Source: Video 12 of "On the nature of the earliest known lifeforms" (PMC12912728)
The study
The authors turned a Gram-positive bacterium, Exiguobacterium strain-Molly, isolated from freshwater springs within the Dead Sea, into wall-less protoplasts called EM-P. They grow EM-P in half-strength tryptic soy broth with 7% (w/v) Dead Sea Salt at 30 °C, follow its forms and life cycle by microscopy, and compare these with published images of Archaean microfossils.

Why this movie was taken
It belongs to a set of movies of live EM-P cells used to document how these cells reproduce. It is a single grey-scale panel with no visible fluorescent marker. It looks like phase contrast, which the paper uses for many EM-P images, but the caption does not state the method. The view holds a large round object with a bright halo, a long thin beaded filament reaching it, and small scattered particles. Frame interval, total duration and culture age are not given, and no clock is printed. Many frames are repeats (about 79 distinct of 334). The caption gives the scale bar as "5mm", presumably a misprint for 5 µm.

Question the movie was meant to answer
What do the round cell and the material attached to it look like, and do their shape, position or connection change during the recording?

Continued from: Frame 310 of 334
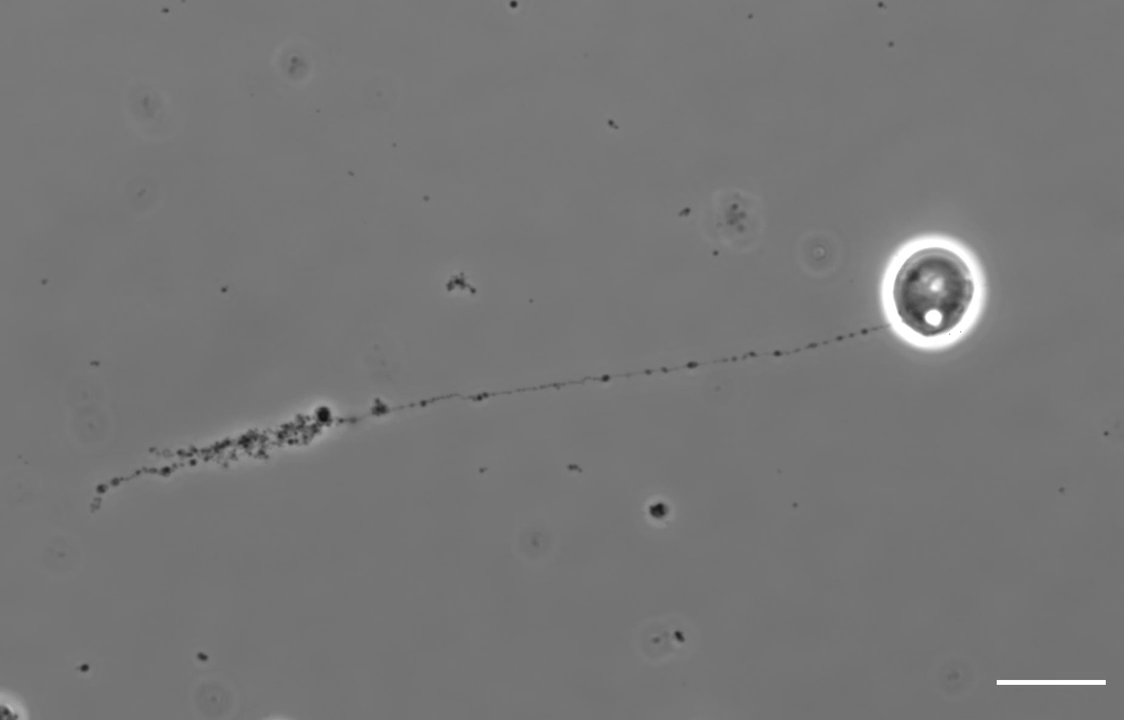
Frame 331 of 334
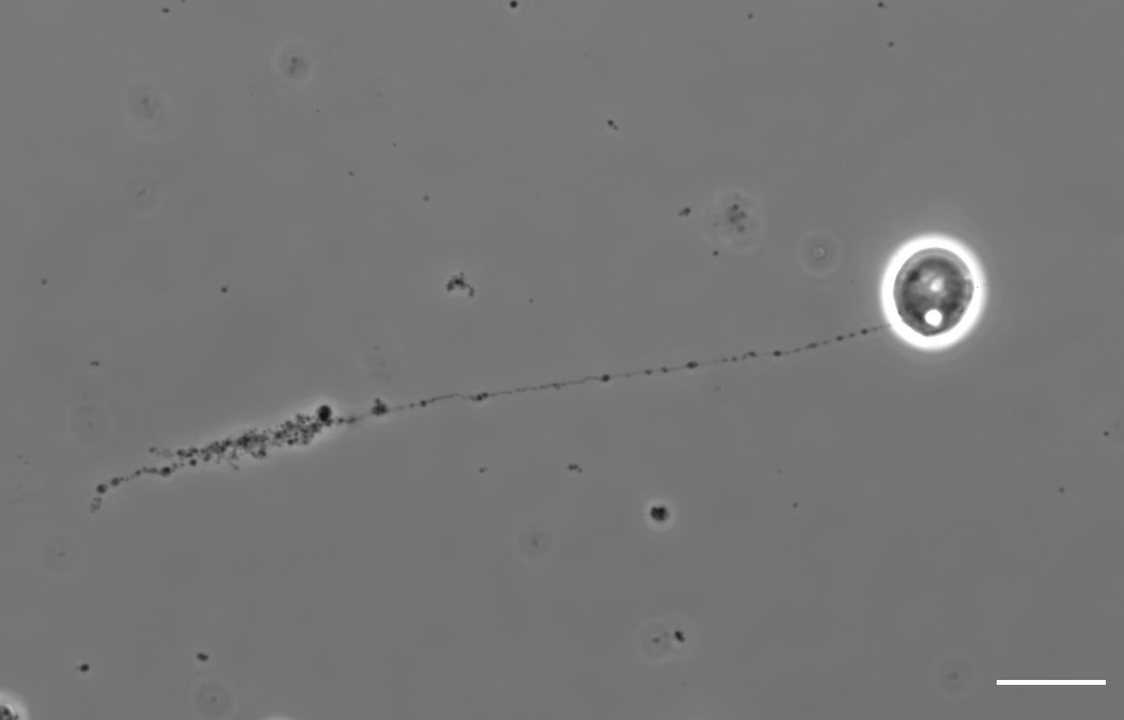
The recording ends with the cell and its beaded strand in the arrangement they started with. The cell keeps its outline and bright inclusions, and the strand keeps its kinks and paired beads and still reaches the halo. I see no growth, fission, bead transport or daughter release.

The loose dark body steps about 0.15 µm farther from the strand (if the bar is 5 µm). It is now about 0.3 µm from its frame 271 position but only about 0.1 µm from where it began. Free diffusion with steps of the size seen between images would typically have carried it about 0.6 µm, so weak holding near the glass is favoured. Its speck has faded from view. The separate clump's arm lifts slightly from its slant, drops and ends hooked. It has not regained the level or upward-curled shapes of the first half, so its preferred direction has shifted, although its motion still looks thermal.

The connection is therefore stable on this unknown time scale, and the strand is probably pinned to the glass. Whether it grew from this cell as a chain of daughters or is membrane or DNA remains unresolved.

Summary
An EM-P protoplast has no wall to hold its shape, so membrane mechanics probably rounds the cell and could shape thin outgrowths into beads. Here a near-spherical cell, about 3.5–4 µm across if the bar is 5 µm, meets a roughly 25 µm beaded strand that leads to a granule cluster and one larger dark body.

From frame 1 to 331 the cell kept its outline and bright inclusions, and the strand kept its kinks and bead order, with most beads fixed to within about 0.03 µm. Only loosely held parts moved. Granules behind the dark body opened into a loop by frame 57 and closed by frame 70. The dark body shifted about 0.1 µm and returned (frames 232–250). A side chain on the cluster's underside extended and folded repeatedly. The separate clump's arm curled up (frames 108 and 142), hooked down (172) and folded back (237 and 258) around a nearly fixed base, so it is a flexible chain; after frame 168 it kept to downward and hooked shapes. Thermal motion is enough to explain these movements, though the movie does not test other causes.

The loose dark body wandered but ended only about 0.1 µm from its frame 1 position, which favours weak holding over free diffusion. A faint speck stayed about 0.8 µm from it, probably on a flexible link. No clock is given, so durations are unknown.

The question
The movie answers this partly. Appearance is clear: a round cell with bright inclusions, a thin beaded strand reaching its halo, and a granular cluster with a thinner chain trailing beyond it (frame 1, unchanged at 331). Cell shape, cell position and the visible connection do not change (compare frames 1, 70, 181, 250 and 331). Only small rearrangements occur in the cluster (frames 57 and 70) and at its dark body (190, 232, 250).

In earlier work on EM-P, late-log cells put out filaments that receive cytoplasm, become strings of beads, detach and break into daughters [PMC10963365]. The strand's appearance fits such a string, but the movie shows none of those steps. The halo hides the junction, so membrane or cytoplasmic continuity is not shown. Growth, fission and daughter release were not seen, so reproduction is not demonstrated, and the unknown time scale prevents excluding it.

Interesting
1. Larger beads sit several micrometres apart with smaller ones between, while beads near the cell are closer and more even. This could record pearling of a membrane tube, with some beads having merged, or fragments strung on DNA. Remains are a real alternative: in another movie of the same study a lysed cell's debris draws out a long, straight, granule-bearing thread, and extracellular DNA and membrane debris are reported in EM-P cultures [PMC10963365]. I am unsure. Membrane and DNA dyes, DNase treatment and bleaching recovery of a cytoplasmic fluorescent protein would separate these and test continuity.

2. The strand stays fixed while cluster granules shuffle without visibly leaving. Only the stretch between the granule knot near the cluster and the first kink flutters sideways, by about 0.02 µm; beyond it the strand is nearly motionless. EM-P filaments were described elsewhere as never static [PMC10963365], so pinning to the glass is likely here, with flexible links between the granules, but tension or a short recording could contribute. Gentle flow, non-stick coverslips and timed fast imaging would test it.

3. One large dark body sits where strand meets cluster. It could be a daughter cell with dense cytoplasm, or a large remnant; confidence is low. Its jostling cannot decide, because EM-P cells kept undulating after being killed with fixatives [PMC10963365]. DNA and membrane-potential dyes, then hours of timed imaging in fresh medium, would show whether it is alive and grows, and whether the granules do too.

